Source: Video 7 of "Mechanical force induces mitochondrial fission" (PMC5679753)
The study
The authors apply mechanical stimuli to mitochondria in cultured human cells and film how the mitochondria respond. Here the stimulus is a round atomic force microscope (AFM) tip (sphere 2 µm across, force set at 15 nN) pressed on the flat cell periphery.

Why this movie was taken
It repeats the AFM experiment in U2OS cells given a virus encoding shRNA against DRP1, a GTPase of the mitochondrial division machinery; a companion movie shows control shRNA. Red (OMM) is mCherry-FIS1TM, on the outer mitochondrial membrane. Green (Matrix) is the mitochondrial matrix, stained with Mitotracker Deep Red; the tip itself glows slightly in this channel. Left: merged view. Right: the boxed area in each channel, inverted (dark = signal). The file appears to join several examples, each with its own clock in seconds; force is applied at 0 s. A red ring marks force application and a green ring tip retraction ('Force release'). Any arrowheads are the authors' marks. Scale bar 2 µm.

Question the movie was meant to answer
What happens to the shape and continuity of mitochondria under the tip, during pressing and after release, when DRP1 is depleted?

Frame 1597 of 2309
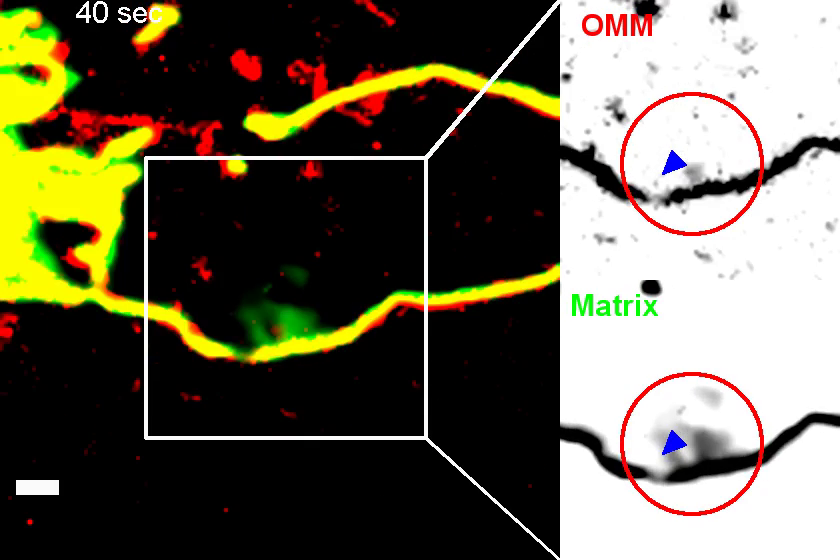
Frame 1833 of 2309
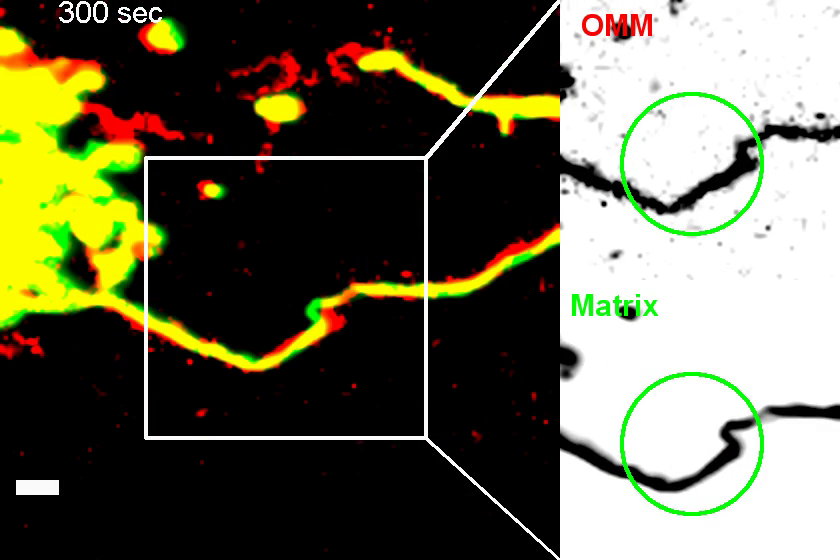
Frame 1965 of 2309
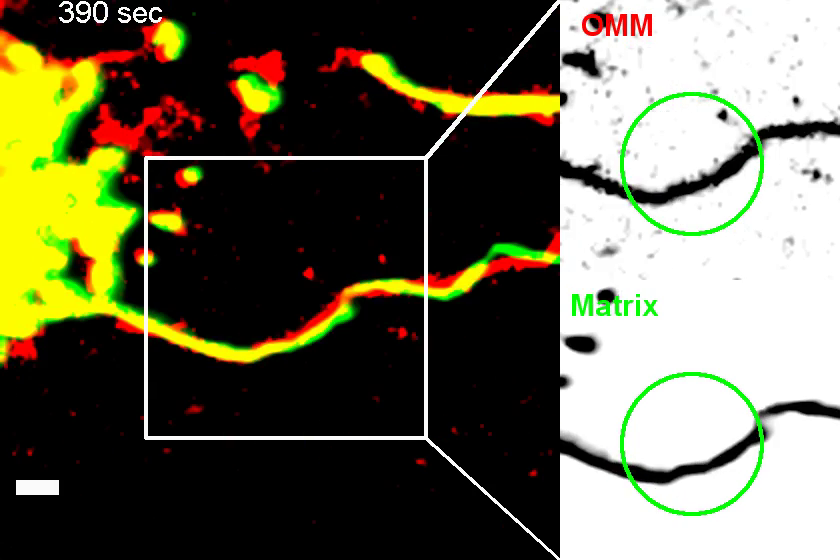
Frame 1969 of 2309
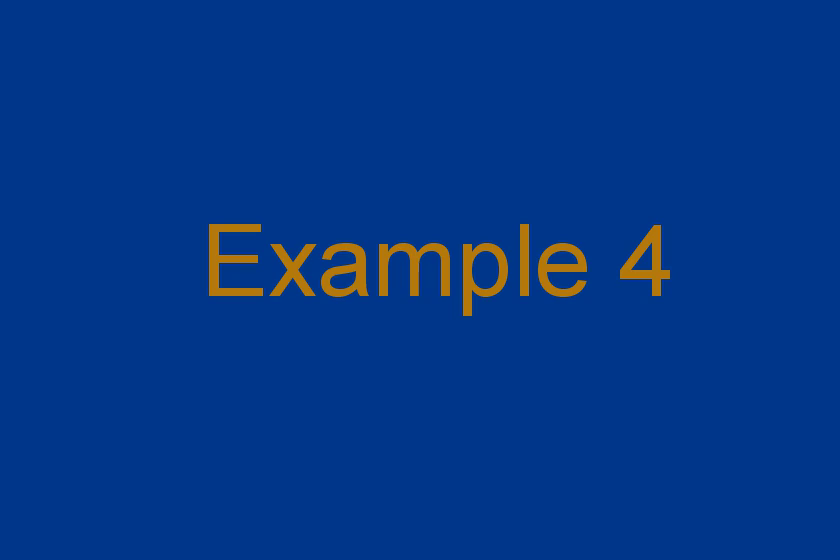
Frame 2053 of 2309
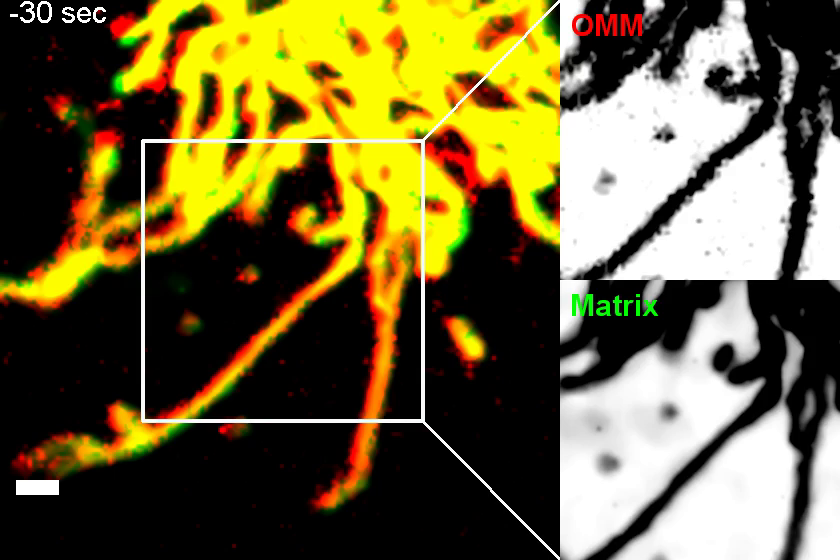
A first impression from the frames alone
An unpressed DRP1-depleted tubule sheds its terminal bulb while the pressed tubule stays whole. Frames: the bulb is still the end of the tubule at 250 s. By 290 s it stands alone and the tubule end has drawn back, and they remain apart at 390 s. The notes place a tapered matrix link at 260 s and a matrix gap at 270 s. The pressed tubule in the same cell narrows but does not part. Knowledge: DRP1 normally completes division. Inference: a thin link at the neck of a terminal bulb may part by tension or by residual DRP1, whereas a squeezed mid-tubule neck does not. The type of constriction, or the pulling force across it, could then matter more than compression alone.

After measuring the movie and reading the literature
An unpressed mitochondrion lost its end bulb once
In one cell depleted of the division protein DRP1, one mitochondrion that was not being pressed lost its rounded end while its pressed neighbour stayed connected, but a single event on each side cannot show that the kind of force made the difference.

First, what could not be tested: tension at the neck, residual DRP1 or dynamin-2, and the rate of bulb loss without pressing. The first reader's idea that pulling succeeds where squeezing fails needs all three. It rests on one event against one, in one cell.

What is seen is firm as far as the matrix goes. In Example 3 an unpressed mitochondrion, 9.4 um from the pressed one, ends in a bulb. The two form one matrix object up to 260 s and two objects from 270 s at every threshold. The gap reaches 3.0 um at 300 s and 3.9 um at 390 s, mainly because the tubule tip draws back. The pressed tubule stays joined, with unbroken outer-membrane signal where its matrix dims.

Several measurements cut against a richer story. The neck was barely thinner than the shaft on a saturated display. Red signal bridged the two pieces at 270-280 s, which suggested that the inner compartment parted first, but a comparable red path outside the matrix was present at 230-250 s, before parting. The bridge is therefore no evidence, and a surviving outer-membrane thread is neither shown nor fully excluded. Two other terminal bulbs in DRP1-depleted cells, in Video 7 Example 2 and Video 8 Example 1, stayed attached on the frames sampled: one of three was lost. Two further possible partings without a terminal bulb, in Video 7 Example 2 and Video 8 Example 2, were too unclear to count; if real they give bulbs no special role.

Tip withdrawal and a new side branch on the same tubule fit motor pulling; this is inference.

The event is also unsurprising. The authors mark a DRP1-independent fission away from a bacterium in knockout cells and count 10 fissions in 41 presses after depletion, although none in 50 bacterial encounters in knockout cells. The shDRP1 blot shows no visible band but is a population average. Optogenetic pulling still divides mitochondria at about a fifth of the usual rate after DRP1 knockdown (PMC10998583), and inner-compartment constriction increases with Drp1 inhibition (PMC5472732).

The figures showing these DRP1-depleted cells (1, 2, 5 and supplements) do not show this event. What remains new is small: in one case, the part lost was a terminal bulb. I class it as a new case of a known kind, with a cause that these images cannot tell.

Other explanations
1. The bulb was always a separate mitochondrion touching the end: about 0.1. For: no photoactivation or diffusion test; saturated display. Against: one object at all thresholds at 240-260 s, and it stays the tubule's end from the start of the example. 2. Only the matrix withdrew and an outer-membrane thread remains: about 0.15. For: red link at 270-280 s; the paper shows matrix-free, OMM-positive thin sections in shDRP1 cells with MFF overexpressed (Fig. 5G; Video 18). Against: path minimum 11 then 0 at 290-300 s; bridge uninformative by the pre-parting control. 3. Focus or imaging artefact: below 0.05; the gap persists through 13 time points. 4. Pressing acted at a distance: cannot be excluded; only about 30 s before pressing are shown, the parting is 270 s into the press, 9-10 um away. 5. First reader's rule, that neck tension and not compression decides: untested, 1 event against 1; and the bulb count (1 of 3 terminal bulbs lost) does not favour it. Residual DRP1 or dynamin-2 at the neck: not imaged, untested.

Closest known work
Nearest: PMC5679753, the source (opened): DRP1-independent fission away from impact in knockout cells; same kind, but mid-tubule. PMC10998583 (opened, passages): pulling divides mitochondria at drawn-out tails; DRP1 siRNA lowers the rate from 46.2 to 8.7 (x10^-3 per min per um2), not to zero; differs because a thin tail is pulled by an optogenetic motor, and here a bulb is lost with no known pull. PMC5472732 (opened, passages): inner-compartment constriction and bulging rise when Drp1 is inhibited and can be independent of the outer membrane; differs in cell type and in not concerning loss of an end bulb in what I read. PMC7478960 (abstract only): KIF5B-driven tubulation. PMC7993880, PMC10638388 (abstracts only): bulb-like mitochondria. Left as new: only that in one event the lost part was a terminal bulb.

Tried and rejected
Neck thinning as a forerunner: too little difference under saturation. Matrix-first division from the red bridge: failed its control, a similar red path was there before. Split of the pressed tubule at 280 s: rejected, matrix 88 and OMM 249 there. Other possible partings, not counted: Video 7 Example 2, a side branch formed at the pressed site lies free after release; Video 8 Example 2, a tubule that ran to the central mass ends freely by about 380 s, in a crowded area and on one-in-30-s sampling. If real, these two weaken any special role for bulbs. Control Video 6: many partings and small pieces, so background division could not be separated from pressing. Video 8 Example 3 goes out of focus from 140 s and the sheet stops at 200 s. Searches 17-20, 23-25, 30-32 returned no title or abstract on terminal-bulb loss without DRP1.

